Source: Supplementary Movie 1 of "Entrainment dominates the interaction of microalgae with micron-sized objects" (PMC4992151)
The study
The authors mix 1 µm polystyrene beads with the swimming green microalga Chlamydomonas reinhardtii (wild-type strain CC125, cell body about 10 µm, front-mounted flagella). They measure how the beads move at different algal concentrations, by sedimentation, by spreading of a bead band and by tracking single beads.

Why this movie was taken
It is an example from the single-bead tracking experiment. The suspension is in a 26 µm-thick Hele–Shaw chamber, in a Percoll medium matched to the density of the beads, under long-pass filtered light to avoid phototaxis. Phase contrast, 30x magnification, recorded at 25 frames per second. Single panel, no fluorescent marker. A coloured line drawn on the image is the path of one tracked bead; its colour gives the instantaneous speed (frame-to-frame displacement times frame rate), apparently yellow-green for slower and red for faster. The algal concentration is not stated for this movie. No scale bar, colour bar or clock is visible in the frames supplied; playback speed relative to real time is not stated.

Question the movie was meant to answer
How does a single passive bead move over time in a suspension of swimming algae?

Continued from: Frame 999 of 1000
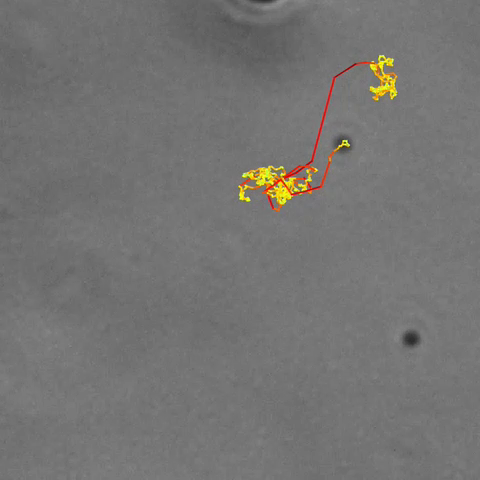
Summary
The system is a passive bead in a viscous fluid stirred by swimming algae. Molecular collisions move the bead all the time, while algal flow moves it only when a cell passes close. If each picture is duplicated, the 1000 frames last about 20 s; otherwise they last 40 s.

The tracked bead mostly jiggled while algae passed far away (frames 1–71, up to 1.4–2.8 s). A pass about one body length away drew it through a nearly closed loop and left it shifted by about one bead width (frames 105–125, 2.1–5.0 s). After a slow thermal stretch, an alga caught it and carried it about ten apparent widths (frames 321–343, 6.4–14 s). Two passes at one to one and a half body lengths then moved it two and a half widths back and through a loop (frames 393–447). An alga swimming straight across it threw it about three widths the other way (frames 697–701). A last pass straight over it moved it about four widths (frames 973–987, 19–39 s). Long spells of local wandering separated these events.

Flagella were never resolved, so the forces are inferred from motion and known swimming mechanics.

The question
The bead moves in two ways: by slow, tangled wandering and by rare, fast displacements when an alga comes close. The movie answers this clearly in kind for this bead. Frames 51 and 199 show the near-thermal state, frames 105–123 a loop with a small net shift, frames 321–343 the large carry, and frames 697–701 and 975–981 kicks by cells that swim over the bead. Each fast run coincides with a visible close pass. The neighbouring bead did not share these jumps, and made its own when algae passed it, so they were local. Similar slow wandering broken by fast jumps is reported for larger colloids among the same algae (PMC9378696).

The movie answers only partly how the jumps arise, because the bead is hidden under the cell or its phase halo for a picture or two at closest approach. With one track and unknown algal concentration, it cannot give jump rates, an effective diffusivity or dependence on concentration.

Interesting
The alga holds the bead beside its front during the large carry: the bead keeps pace with the cell for several pictures, then reappears behind it. This may mean that slow flow at the cell surface traps particles that come head-on. A high-magnification movie of the same experiment shows a bead met by the front of a cell sliding round the flank and being left at the rear. I am confident of the carrying, less so of the mechanism. High-speed imaging of flagella and bead, varying bead size, would test it.

The bead moves inward behind departing algae (frames 115–123, 331–343 and 979–987). This fits a puller's flow, though three passes cannot exclude chance or flagellar contact. Averaging many bead paths in the cell's frame, and comparing flagellar mutants, would test it.

The neighbouring bead ends about four to five widths from its start, at least as far as the tracked bead, without a long capture. Visible close passes gave it three clear pushes of about one to two widths (frames 497–505, 723–733 and 777–783), the third against the second, while one alga crossed over it with hardly any effect (frame 421). Closeness in the image is therefore not enough; depth and the side on which the cell passes probably matter. Tracking many beads in depth, with and without algae, would test this.

